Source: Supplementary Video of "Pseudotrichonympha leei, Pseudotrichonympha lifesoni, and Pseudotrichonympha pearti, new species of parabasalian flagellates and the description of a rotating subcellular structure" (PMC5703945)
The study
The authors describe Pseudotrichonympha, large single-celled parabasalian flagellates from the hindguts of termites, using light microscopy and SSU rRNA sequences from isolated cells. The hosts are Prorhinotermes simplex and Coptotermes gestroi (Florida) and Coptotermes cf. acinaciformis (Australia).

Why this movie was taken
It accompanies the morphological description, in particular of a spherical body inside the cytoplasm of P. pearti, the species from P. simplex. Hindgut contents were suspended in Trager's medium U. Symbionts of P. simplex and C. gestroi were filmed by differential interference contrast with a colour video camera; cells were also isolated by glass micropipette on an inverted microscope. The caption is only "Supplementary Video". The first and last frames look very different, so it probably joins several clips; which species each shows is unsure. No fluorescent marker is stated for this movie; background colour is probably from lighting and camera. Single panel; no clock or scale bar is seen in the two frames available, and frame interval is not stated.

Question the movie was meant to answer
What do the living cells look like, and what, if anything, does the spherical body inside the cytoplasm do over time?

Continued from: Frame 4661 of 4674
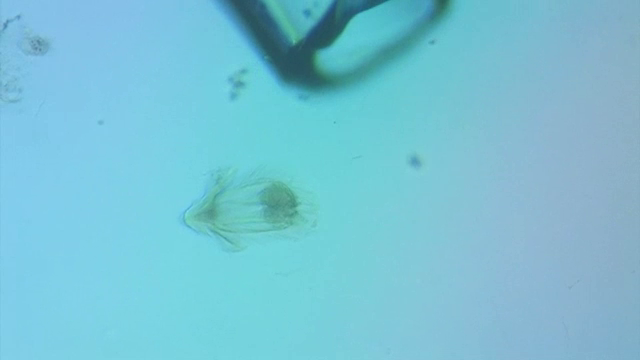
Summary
*Pseudotrichonympha* is built around a front-anchored flagellar coat enclosing a granular, wood-processing cell body. *P. leei* (to about frame 1090) shows a clear cap, a rostral axis and flagellar rows converging on it. *P. lifesoni* (about 1091–1529; the untitled cells that follow are unsure) keeps probable wood fragments, coarsest toward the rear, inside a granule-poor cortex. *P. pearti* (titled by 1841; later clips presumed) shows the coat in most detail: rows fan from the rostrum and flagella lie locally aligned in gentle waves (2191), on both faces of the cell (2611). Besides its nucleus it has a spherical body, a clear sheath around a lumpy core with a tail-like extension (3381), and in several cells the core rotates while nucleus and cytoplasm stay still. At 4151 the lobed nucleus alone glowed in fluorescence, probably of a DNA dye. A pipette then took up one whole cell (4441–4661), which in known practice ties a sequence to a morphology. No cell visibly swam, and no flagellar stroke could be followed. Frame numbers are used because the frame interval is unknown.

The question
The movie answers the first half fairly clearly: the living cells are long and tapered, with a capped rostrum, dense flagella and a granular interior (1091, 1271, 2191, 4441). It also answers the second half: the spherical body turns. In one cell the core rotates counterclockwise, as viewed, by about 9 degrees every 8 frames, while the nucleus beside it does not turn (3385–3521). In another its pattern returns about every 100 frames (2937–3381), and in the titled cell about every 48 (1681–1833). In two further clips the core changes while its surroundings hold (2361–2417, 2681–2745), though no direction could be followed. In others no turning is seen (1841–1977, 3811–3993). The body does not visibly fill or empty: the ring, crescent and slit before 2931 follow the focus, as the spheres outside the cell show. What drives the rotation, and what it does for the cell, are not shown.

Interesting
1. The core turns as one piece inside a steady sheath, at rates that differ several-fold per frame between cells (1681, 2937, 3401). This could mean a motor at the sheath or tail acting on a structured core, with speed set by energy supply or cell health. Confident of rotation, low confidence in the mechanism. Test: record at a known frame rate, add microtubule, actin or ATP inhibitors, and label tubulin and actin.

2. The spherical body's core may be an organelle, engulfed material or a symbiont. It lacks the strong signal of the nucleus (4151), which argues against a second nucleus. Low confidence, because the dye is unnamed, the exposure could hide weak DNA, and that core was not turning. Test: serial-section electron microscopy, plus a named DNA stain on a cell whose core was first seen rotating.

3. The nucleus may be lobed. At 4151 the glowing structure is two lobes joined by a bridge, and at 3661–3811 a line with granular texture parts two lumpy regions at one depth while a single rim encloses them at another, as a folded nucleus would. Moderately sure of the shape, unsure of the cause. Test: confocal stacks with DNA and nuclear-envelope markers.

